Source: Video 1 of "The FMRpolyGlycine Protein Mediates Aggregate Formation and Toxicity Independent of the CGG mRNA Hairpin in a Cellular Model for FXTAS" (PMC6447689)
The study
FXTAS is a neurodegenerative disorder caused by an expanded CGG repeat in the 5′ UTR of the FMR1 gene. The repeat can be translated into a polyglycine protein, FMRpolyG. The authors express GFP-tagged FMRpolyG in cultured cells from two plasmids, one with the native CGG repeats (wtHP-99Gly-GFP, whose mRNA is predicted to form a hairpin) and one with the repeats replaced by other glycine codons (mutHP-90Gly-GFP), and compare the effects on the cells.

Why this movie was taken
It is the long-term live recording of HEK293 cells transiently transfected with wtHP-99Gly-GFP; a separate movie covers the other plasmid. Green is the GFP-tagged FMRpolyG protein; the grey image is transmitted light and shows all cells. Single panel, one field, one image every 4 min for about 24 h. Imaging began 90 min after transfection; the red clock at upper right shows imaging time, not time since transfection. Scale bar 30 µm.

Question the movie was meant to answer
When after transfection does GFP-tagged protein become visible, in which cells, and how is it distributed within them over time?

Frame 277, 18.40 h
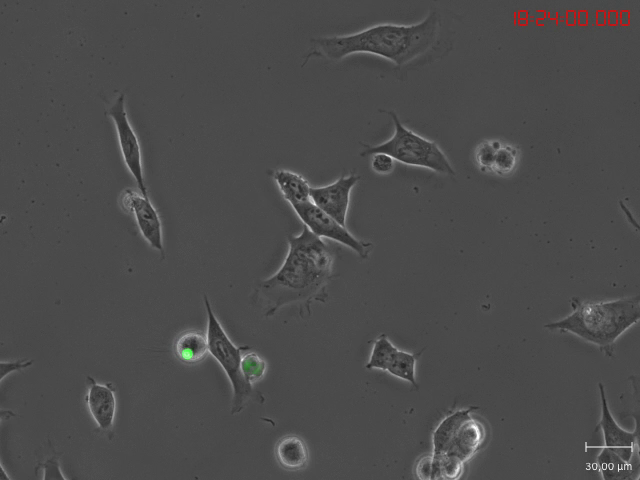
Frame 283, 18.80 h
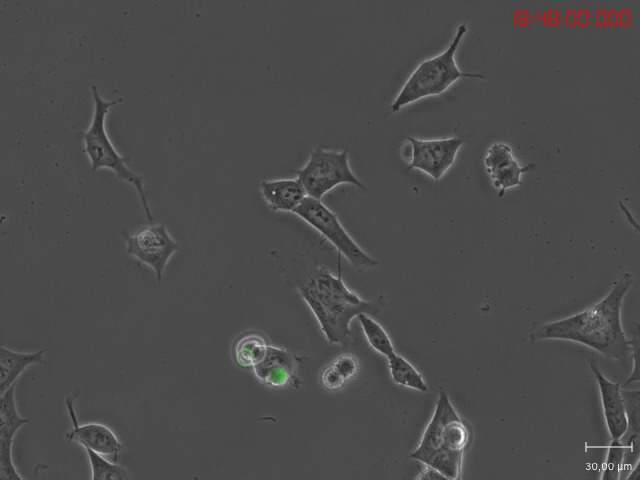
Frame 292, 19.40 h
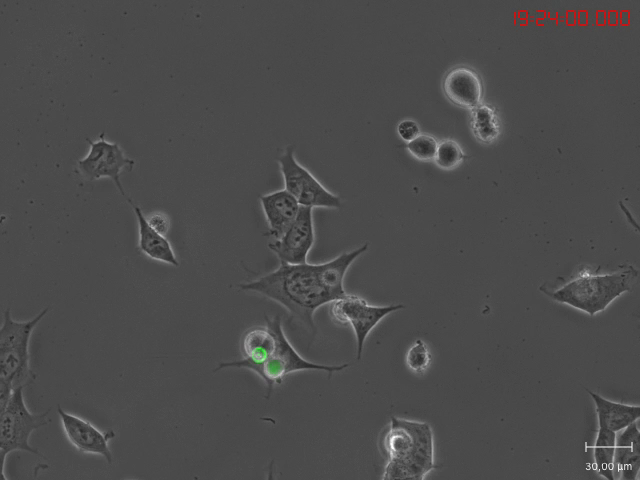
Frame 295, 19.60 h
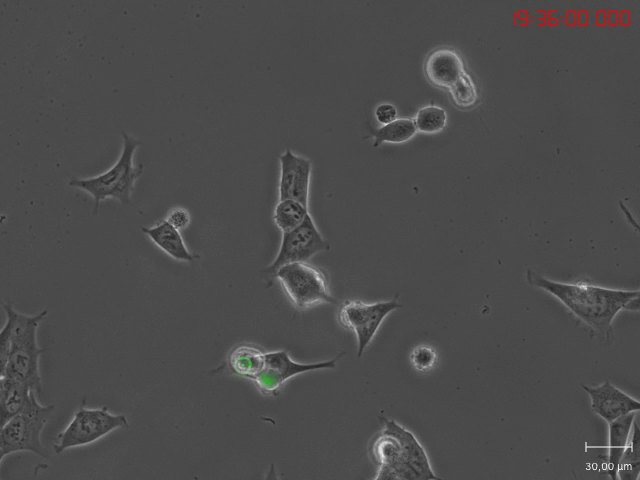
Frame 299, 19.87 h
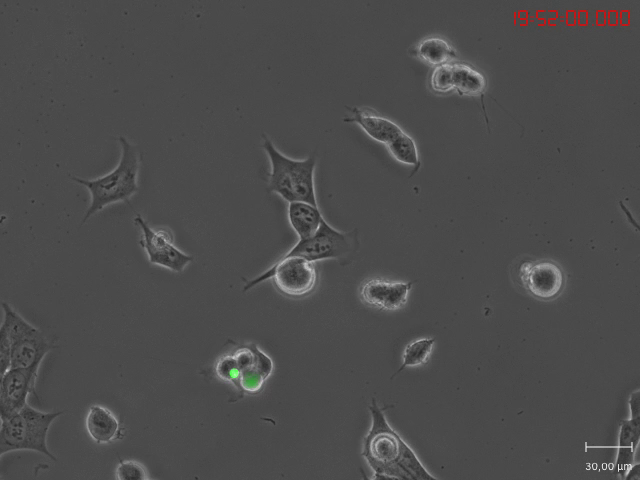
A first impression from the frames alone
One FMRpolyG aggregate is carried whole through an apparent division and goes to one daughter. Seen: one compact body before rounding (18.0 h), one during about 80 min of rounding, one beside two lobes (19.73-19.87 h), and one in a single respread cell (20.33-21.47 h), with no fragments or second focus. Known: aggresome-type bodies can be inherited by one daughter. Inference: the polyglycine body behaves as an indivisible solid load that mitosis neither dissolves nor splits, so division would clear the visible aggregate from one cell per generation. This is a single event, and crowding limits lineage certainty.

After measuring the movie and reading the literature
One daughter cell inherits the whole protein clump
In the one division that could be followed, a human cell carrying a single clump of the polyglycine protein linked to FXTAS divided, and the clump went undivided to one daughter while no clump was detected in the other.

What is missing comes first: this is one division (1 of 1), with no chromatin marker, saturated green and one focal plane. No second event could be scored in the other live movie.

The division itself is convincing. For hours one bright body sits beside a nucleus with dark nucleoli. Between frames 269 and 271 the nuclear outline and nucleoli vanish, and the cell then rounds up. It stays round, with the body at its edge, until two lobes appear at frame 296. The left lobe holds the body and respreads first; the right flattens about half an hour later. A GFP-negative neighbour lies beside and partly under the pair but is seen separately. Many cells here round up without dividing, so the case rests on nuclear breakdown followed by cleavage, not on rounding.

The body is single before and after. In frames 283-296 it becomes a ring or arcs, but the cell edge blurs at the same moment and one disc returns at 297, so this is focus. Green excess in the sister lobe never exceeds 5.5, against 168-189 in the body. Median area is 36 pixels before and 40 after. Equal mass cannot be shown, and small pieces or soluble protein in the sister are not excluded. The sister is later lost among neighbours, and even the bearer is uncertain after frame 336.

The interpretation is partly supported. Solid behaviour agrees with the paper's FRAP, about a tenth mobile in aggregates, but that was not measured in mitosis. One undivided object can only go to one side, so no sorting is shown. 'One cell cleared per generation' is not supported by one event.

The figures and passages examined in the source paper do not report it. The phenomenon is known: Rujano and colleagues filmed polyglutamine aggresomes inherited by one daughter in the same cell line (PMC1750924). What remains new is a single polyglycine case, in a system whose aggregates are described as not centrosomal; this body's relation to the centrosome was not tested.

One side measurement is only a lead. This cell was round for 80-92 min before cleaving; nine GFP-negative divisions took 16-52 min. Rujano found no delay with single aggresomes. With one cell, unblinded scoring and a cell that lifted out of focus (rank p=0.1), chance is not excluded. Tens of inclusion-bearing divisions with a chromatin marker, unsaturated GFP and z-stacks would settle it.

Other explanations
1. Lobes are a neighbour or blebs, not daughters. For: a GFP-negative cell touches and partly underlies the pair; the later sister is hard to follow. Against: that neighbour is visible as a separate spread cell beside both lobes at 297-299, and cleavage follows nuclear breakdown. About 6%.
2. A fragment went unseen into the sister. For: clipped display, out-of-focus frames. Against: similar body area, sister maximum 5.5 or less. Sizeable fragment about 3%; sub-resolution pieces cannot be judged.
3. The ring and arcs at 283-296 are a dissolving or splitting body. Against: synchronous blur of the cell and return of a single disc. About 1%.
4. Centrosome-linked sorting, as for aggresomes. For: juxtanuclear body. Against, for the population: few aggregates at the MTOC (Fig 6B), 'not classical aggresomes'. This particular body was not stained, so it is open.
5. The long mitosis is a load effect, or else chance, lifting off, stress or light. 1 inclusion cell against 9 controls, longest of 10 (rank p=0.1): undecided.

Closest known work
Nearest, opened: PMC1750924 (Rujano 2006). Time-lapse of HEK293 cells with YFP-tagged polyglutamine huntingtin: aggresome-bearing cells complete mitosis and only one daughter inherits the aggregate. Same: cell line, transient transfection, single perinuclear inclusion, whole inheritance. Differs: polyglutamine, centrosome-linked aggresomes, no delay (70±10 vs 65±10 min), strong delay only with scattered inclusions; small aggregates away from the MTOC were not detected in mitotic cells. Left as new: the same outcome, once, for a polyglycine inclusion.
PMC6018535 (Derbis 2018, opened by keyword): FMRpolyG-GFP foci per cell fall after 72 h, attributed to division and death; no inheritance imaging in the passages returned.
PMC7658978 (vimentin and asymmetric partitioning of aggregates): not opened, search abstract only.
Two searches for FMRpolyG or CGG-repeat inclusions at division gave no such report.

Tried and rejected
Integrated GFP before and after division: rejected, saturated and out of focus. Registration for drift failed because cells cross the patch; not used. Rings as splitting: rejected as defocus. Following the bearer past frame 332: it passes through a crowd of round cells at 336-342, so which cell holds the body afterwards is uncertain; a faint extra speck near the body was seen by eye at 358 but the low-threshold count found no separate component there. Nuclear position in the daughter (304-328) cannot be told in phase. Extra control divisions looked for on review: two more usable, both shorter; several other round cells (frames 10-29, 128-139, 304-333) showed no clear cleavage and were not counted, so rounding alone is common in this field and is not proof of mitosis.

